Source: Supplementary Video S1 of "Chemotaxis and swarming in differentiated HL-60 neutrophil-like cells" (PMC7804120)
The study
The authors differentiate the human leukemia line HL-60 into neutrophil-like cells (dHL-60) and use microfluidic and micropatterned assays to compare their behaviour with that of primary human neutrophils.

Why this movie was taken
It shows the tapered-channel assay with dHL-60 cells; which differentiation protocol was used is not stated for this movie. Cells are loaded in the chamber at the bottom; the chambers at the top hold the chemoattractant fMLP. Channels joining them are stated to be about 500 µm long, narrowing in cross-section from 20 µm² at the bottom to 6 µm² at the top. Blue is Hoechst (nuclei); the grey image appears to be transmitted light. Coloured circles, where present, are added by the authors to pick out example cells. The printed clock runs from 00:00:00 to 03:32:00 h; many frames are repeats. Printed scale bar 50 µm; it does not agree well with the stated channel length, so treat distances with caution.

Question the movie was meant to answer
How do individual dHL-60 cells behave over time in progressively narrowing channels with a chemoattractant at the narrow end?

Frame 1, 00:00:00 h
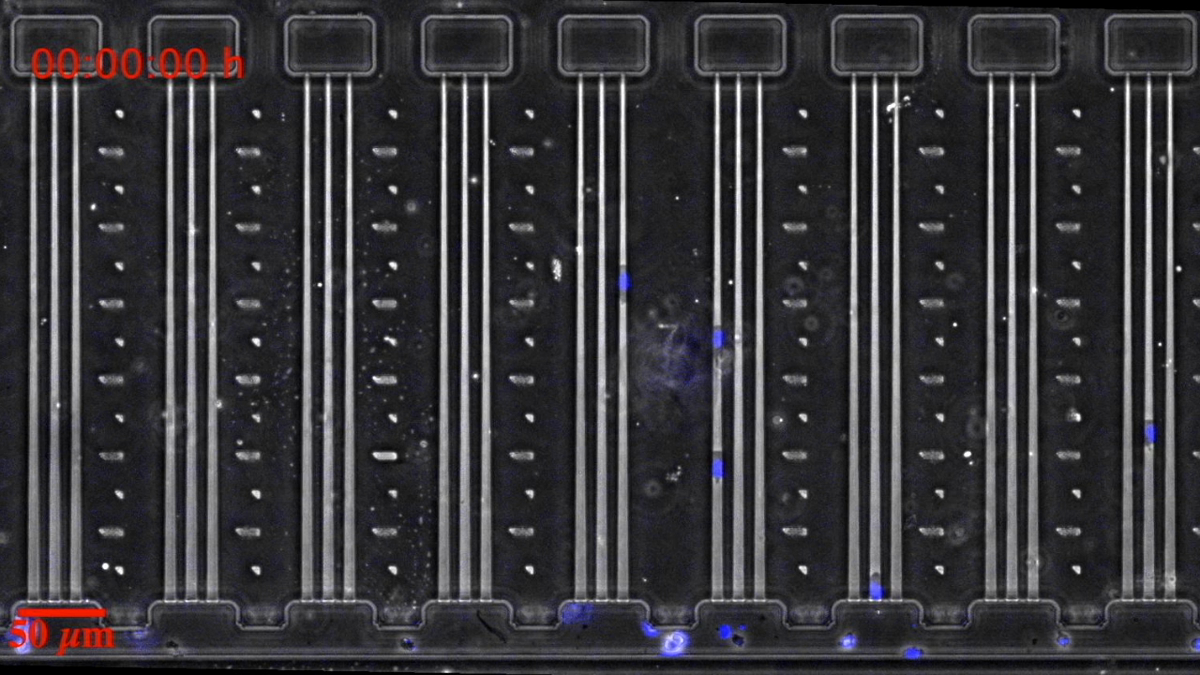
DHL-60 cells, a leukemia line differentiated into neutrophil-like cells, are being asked to climb toward fMLP while their path tightens from 20 to 6 µm² in cross-section. In neutrophils, fMLP, a bacterial-type formyl peptide, binds the G-protein-coupled receptor FPR1. Signalling through PI3K and Rac drives actin assembly at the front, while RhoA and myosin II contract the rear. In a channel the walls leave a cell essentially two directions, so persistence, stalling and reversal become easy to read. The nucleus, marked by Hoechst, is usually the largest and stiffest part of the cell, so the taper probes whether the cell can deform it and keep its polarity.

Recruitment has already begun at clock zero: five cells occupy channels, while others remain in the loading chamber. One cell has just entered, its cytoplasm ahead of a nucleus still near the mouth. Three nuclei lie about a quarter, a third and half of the way up, the first and last of them in the same channel, and the most advanced is about 60% up. Their dark bodies span the channel width, with cytoplasm visible around the nucleus. In narrow channels, neutrophils can disturb the chemoattractant gradient behind them (PMC7220926), so the follower may sense a weaker gradient. One still image cannot show which cells are moving, or in which direction.

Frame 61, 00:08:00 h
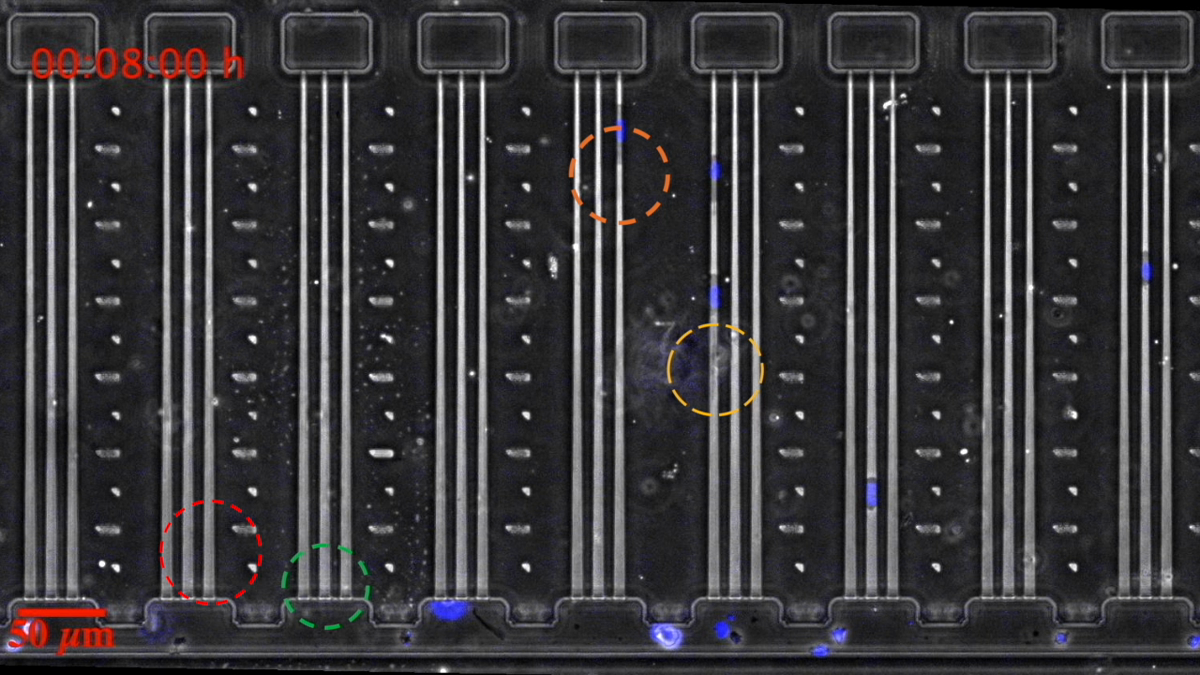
All five channel cells are migrating persistently toward fMLP, so the cells already polarized at clock zero have kept a single front through tighter cross-sections. Four advance by about 30% of the channel in 8 minutes (roughly 19 µm/min if the channel is 500 µm, nearer 12 by the scale bar). None reverses. Their nuclei are carried along without a visible halt. This probably reflects actin-driven extension plus rear contraction, with confinement stabilizing that polarity. Passive flow fits less well because individual speeds differ.

The two cells sharing a channel keep nearly the same spacing, which weakens my earlier guess that the follower is handicapped by a blocked gradient: enough cue may leak past the leader, or its polarity may be self-sustaining. The recent entrant covers less distance and slows to about half its initial pace. The most advanced cell also slows modestly, possibly because the narrow end resists its nucleus. No new cell has entered a channel.

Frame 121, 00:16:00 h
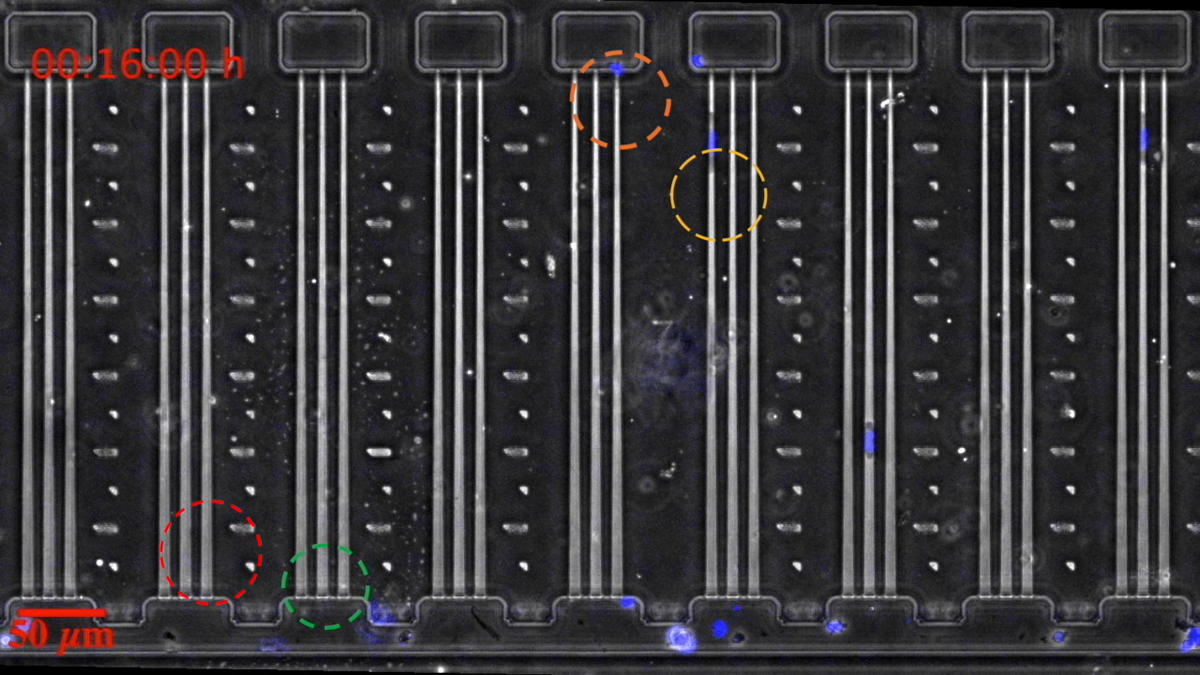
Two dHL-60 cells complete the climb, and their nuclei pass the narrowest cross-section into the fMLP chambers by 12 min. The leader of the shared channel covers the final fifth in about 4 minutes, somewhat faster than its follower. Between 12 and 16 min its nucleus shifts sideways along the chamber edge, as expected once the walls stop enforcing one axis. The other arrival's nucleus stays just beyond the exit. It may be pausing, perhaps with its rear still in the channel, or because receptors are near saturation and the gradient there is shallow.

The shared-channel follower again advances about 30% in 8 minutes despite the tighter taper, and the cell in the far channel moves about 25%. This weakens my suggestion that nuclear resistance slows cells near the narrow end. The late entrant is slower, about 10%, even in a wider section, pointing instead to cell-to-cell differences in polarity or contractility. None reverses, and no new cell enters.

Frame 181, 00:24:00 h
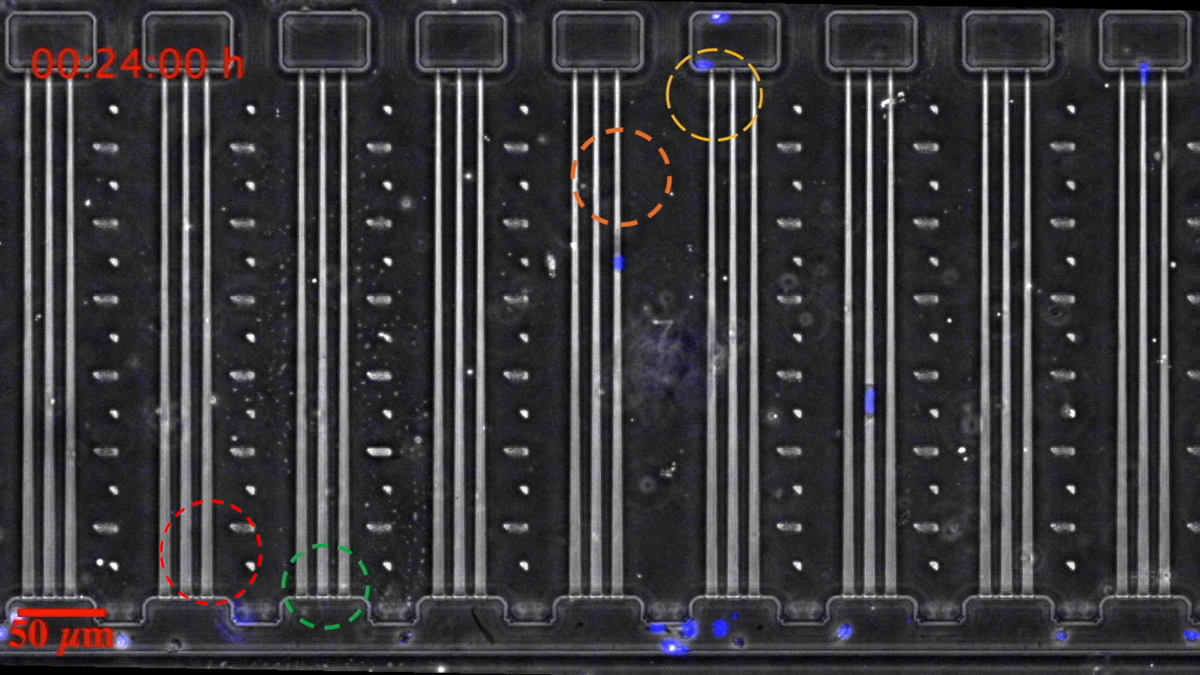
One dHL-60 cell has reversed its polarity: the cell that paused at the exit re-enters its channel and migrates away from the fMLP chamber, so it had not committed to leaving, as I assumed. Its nucleus retreats about 16% of the channel by 20 min and 20% more by 24 min, comparable to its climbing speed, while neighbours climb. This suggests active migration rather than flow or recoil. Receptor desensitization, a shallow gradient at the exit or a switch of the Rac front and myosin rear could each explain the turn; the frames cannot separate them.

The shared-channel follower exits, and its former leader crosses to the chamber's far wall. The far-channel cell brings its nucleus to the exit but covers only about 13%, half its previous distance, so nuclear resistance becomes plausible again. The late entrant still crawls, at about 7%. At 20 min another cell's nucleus enters the wide end of the reversing cell's channel, but by 24 min it has left, probably back into the loading chamber.

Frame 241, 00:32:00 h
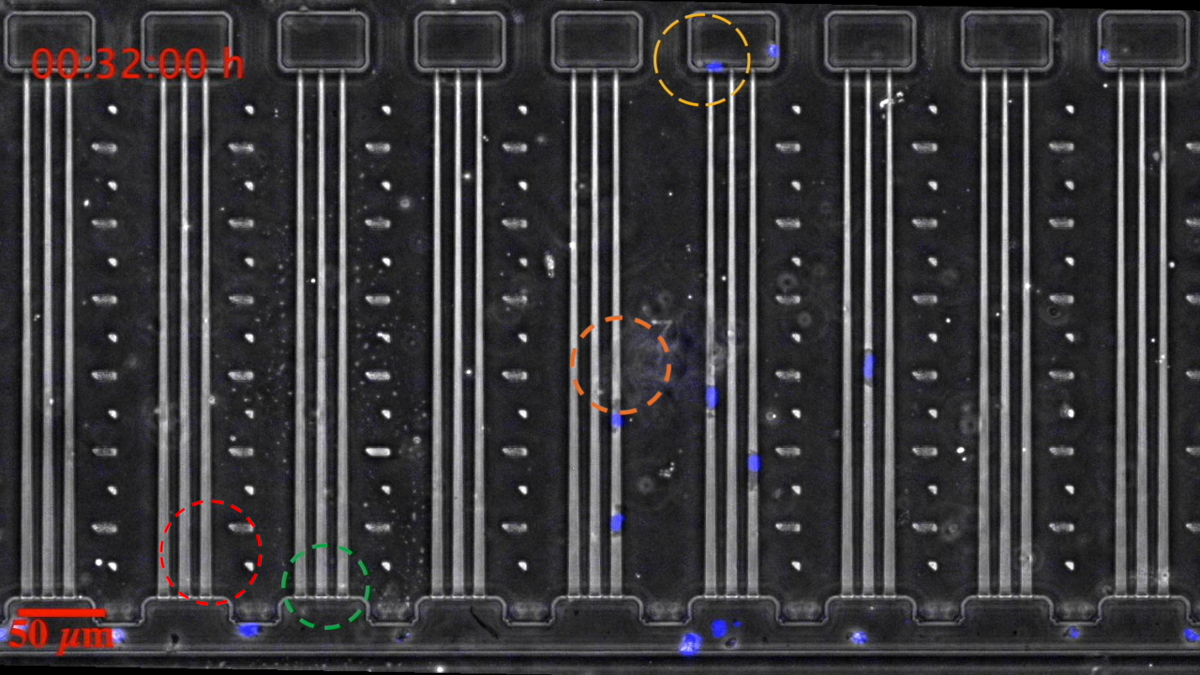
Three more dHL-60 cells leave the loading chamber for fMLP by 28 min, probably from the cluster beneath the two neighbouring channel groups. Two take separate channels and advance about 20% of the length in the next 4 minutes, among the fastest climbs so far. Such clustered entry could reflect local crowding or a relay signal such as LTB4, which neutrophils are known to release, but this movie reports neither.

The third enters the reversing cell's channel and climbs about 8% while that cell keeps descending, so their gap halves. Opposite movement in one channel argues strongly against flow. The reverser also slows, from about 18% to 12% per 4 minutes, although its path is widening, so nuclear squeezing is unlikely to be the brake; its reversed polarity may be weakening.

The late entrant still creeps upward, about 6% in 8 minutes. The far-channel cell finally exits and moves sideways. In the shared-channel cells' chamber, both reposition, and one nucleus now lies beside a channel exit; whether it will re-enter is unclear.

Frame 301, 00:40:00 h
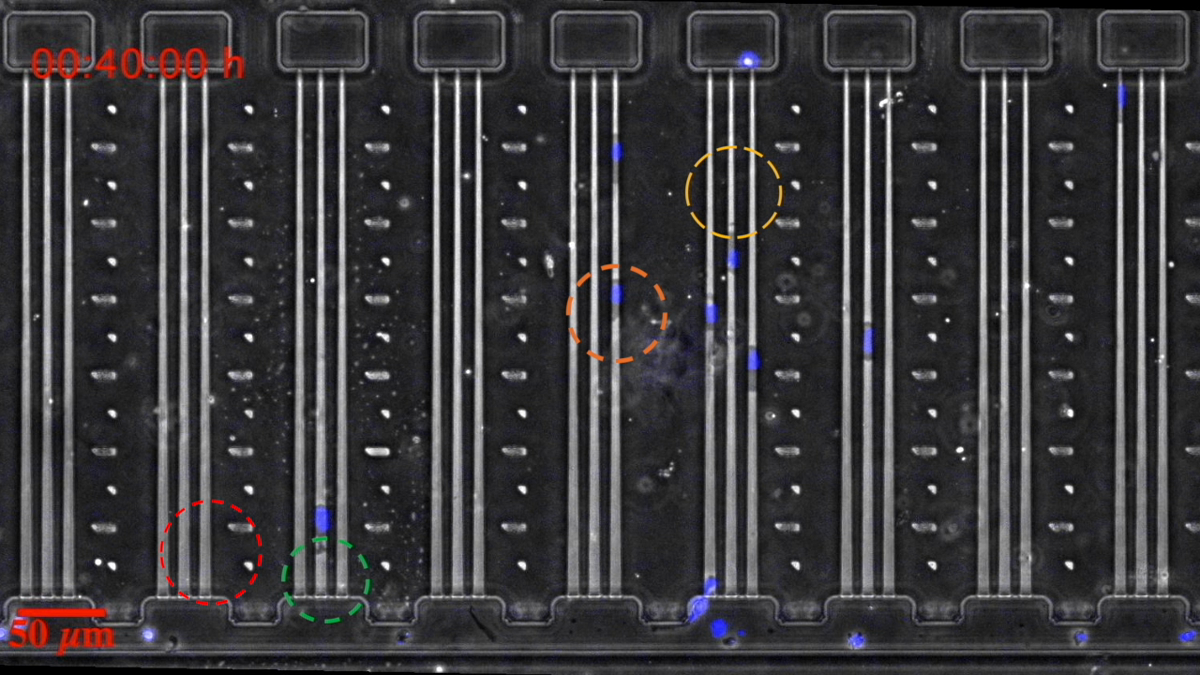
Arrival at the fMLP source is not holding dHL-60 cells: three of the four that reached the chambers have now turned back at least once. One of the former shared-channel pair re-enters through the neighbouring middle channel, its nucleus about 36% down by 40 min, and the far-channel cell re-enters after 36 min, through a neighbouring channel. This fits lost directional information in the chamber, from a flat gradient or receptor desensitization.

The original reverser turns again and climbs about 50% in 8 minutes, with the cell below climbing about 44%. This assumes they kept their order. The ring added by the authors instead stays with the lower nucleus, but then the other cell would have had to squeeze past it and cover 44% of the channel in 4 minutes, faster than any climb so far. Their nuclei stay about 20% of the channel or more apart, so contact need not be the trigger; the descending polarity probably collapsed and re-formed toward fMLP, though pressure from the follower is possible.

The two fast entrants slow to roughly half or less of their earlier speed, and the late entrant still creeps. Another cell enters the third channel group, and nuclear signal stretches into a mouth beside the loading-chamber cluster.

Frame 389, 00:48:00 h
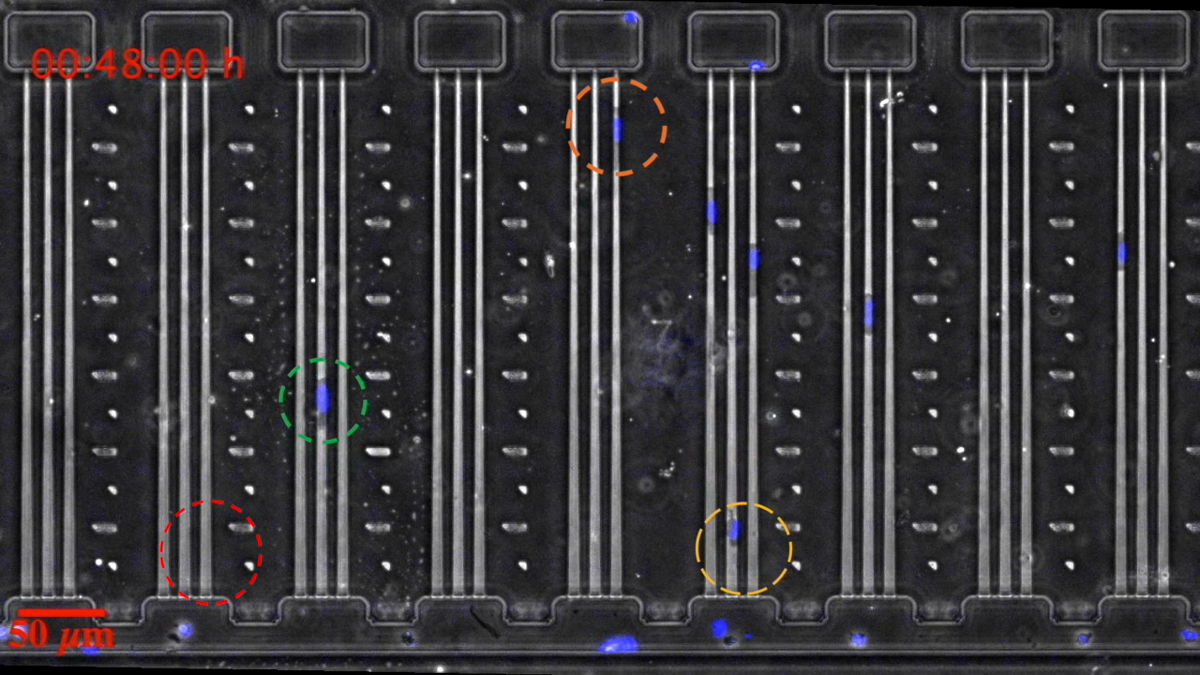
DHL-60 cells migrating away from fMLP now keep their polarity as stably as climbers do, so reversal is a sustained run rather than a brief lapse. The former shared-channel cell descends about 51% of its channel in 8 minutes, without slowing and faster than any current climber. The far-channel cell covers about 30% downward at a steady pace. Neighbours climb alongside, so bulk flow is unlikely. Self-sustaining polarity probably carries both cells against the cue, and the widening path may ease the nucleus; persistent memory and a repellent signal cannot be told apart here.

The original reverser re-enters its chamber by 44 min, then crosses it; the cell below climbs about 32% at near-constant speed into the taper. The two former fast entrants each advance about 19%, the newest climber about 23%, and the late entrant only 5%, keeping its individually slow pace. The nucleus stretched into a channel mouth withdraws by 44 min, probably an abandoned entry, and no new cell commits to a channel.

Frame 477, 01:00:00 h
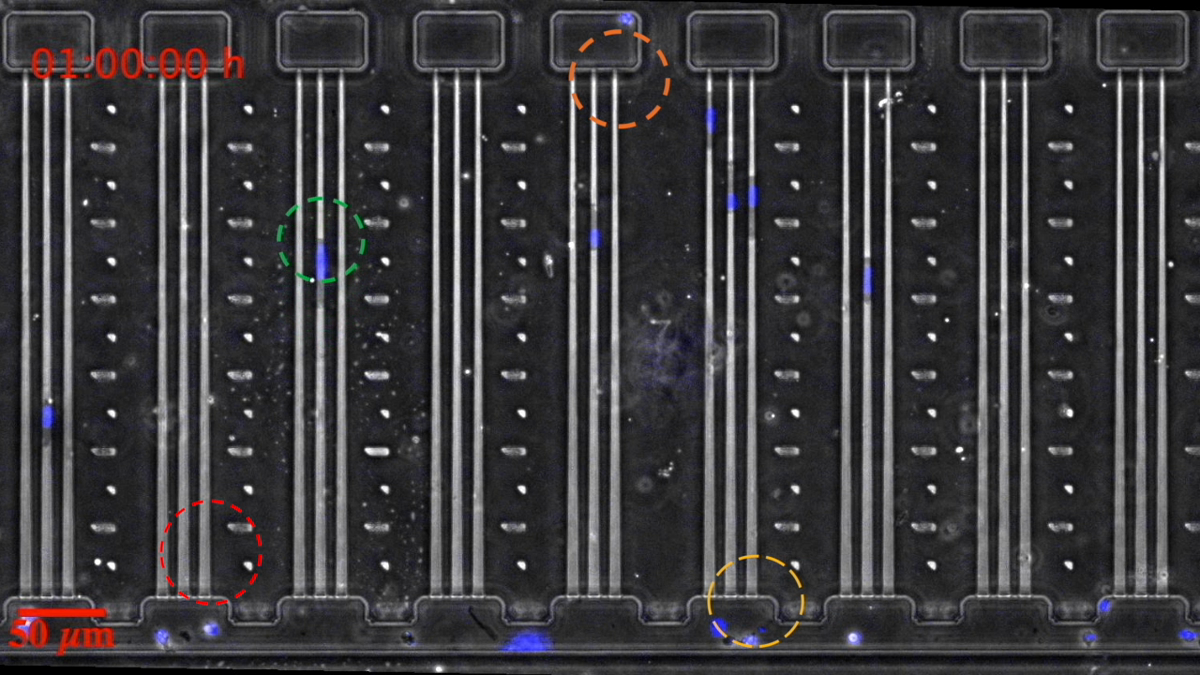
DHL-60 cells now complete full round trips: two descenders carry reversed polarity the whole way back into the loading chamber, one by 52 min and the far-channel cell by 60 min. The latter speeds up from about 20% to 28% of the channel per 4 minutes as its path widens, so reversed polarity need not fade there; easier nuclear passage may help.

All four earliest arrivals have now turned back, as the other former shared-channel cell re-enters a middle channel by 56 min. In the neighbouring chamber a new arrival exits by 52 min; one of its two occupants, probably that newcomer, then descends about 26% in 4 minutes.

Climbers are less uniform. The two former fast entrants decelerate, to about 4% and 1% in the last 4 minutes. A new entrant drops from 23% to 6% while still in a wide section, so squeezing alone cannot explain slowing; an initial burst followed by adaptation is possible. The third-group climber holds 8–10% per 4 minutes, while the late entrant still creeps.

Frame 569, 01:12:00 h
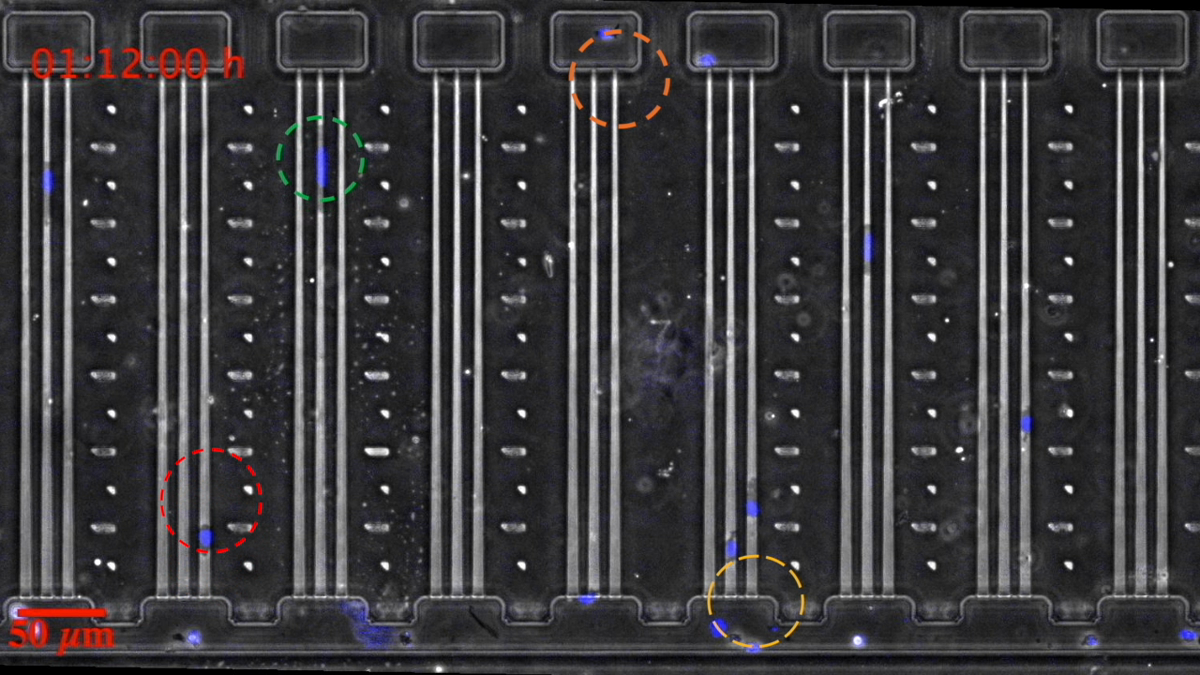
DHL-60 cells can give up the climb without reaching the fMLP chamber. A cell about three-quarters up, probably one of the stalled fast entrants, starts descending slowly, about 5% of its channel in 4 minutes, then 26% and 29%. This ramp suggests that its old front collapsed before a new front and a contractile rear consolidated at opposite ends. A flat gradient inside the chamber therefore cannot explain every reversal; narrowing or receptor desensitization remain possible. The other fast entrant exits by 68 min.

Two descenders from the chambers also persist, one reaching the loading-chamber mouth by 72 min. The entrant that slowed in a wide section resumes, climbing about 14%, 21% and 10%, so its slowing was a pause, which weakens my idea of lasting adaptation.

The third-group climber holds about 6% per 4 minutes with an elongated nucleus, consistent with squeezing, while the late entrant creeps at 2%. Two new cells enter, one by 68 and another by 72 min, so recruitment continues; the first climbs about 26% in 4 minutes.

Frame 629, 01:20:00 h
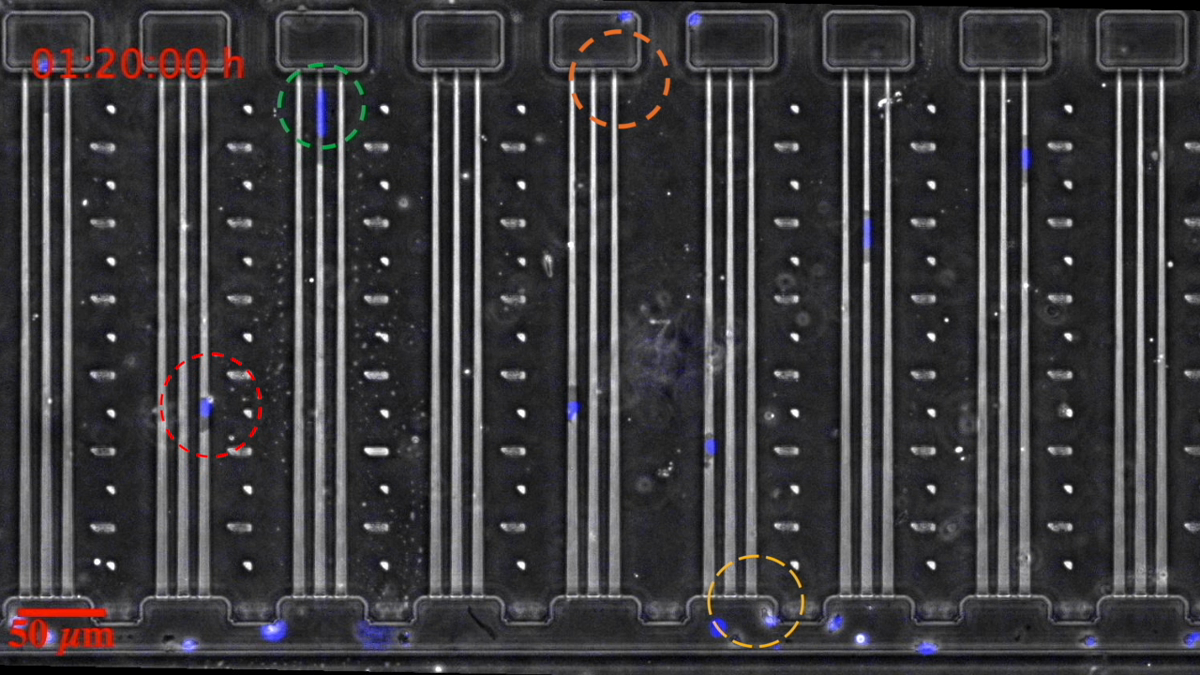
Every dHL-60 cell remaining in a channel is now climbing toward fMLP: the last two descenders have left by 76 min, the one that abandoned its climb among them, and no new reversal appears. A returned cell probably turns back toward fMLP at once: one descender's nucleus lies across the mouths of its own and the next channel at 72 min, and by 76 min a nucleus is about 24% up that next channel, with no other nucleus beneath the group. By 80 min another cell climbs from the mouth beside the last two descenders, and it may be one of them or a loading-chamber neighbour. At least the first of these reversals therefore looks temporary.

The taper affects cells very unequally. One recent entrant covers about 28% and then 22% of its channel per 4 minutes, reaching over four-fifths up with little braking, while the third-group climber makes about 6% and 4% and the late entrant 1–2%. The third-group nucleus is conspicuously elongated and carries about twice the usual Hoechst signal, so nuclear size may slow it. The late entrant's nucleus is only moderately long, with an ordinary signal, so nuclear stiffness or weak rear contraction is likelier there. The cell that paused earlier climbs steadily at about 11% and reaches the exit.

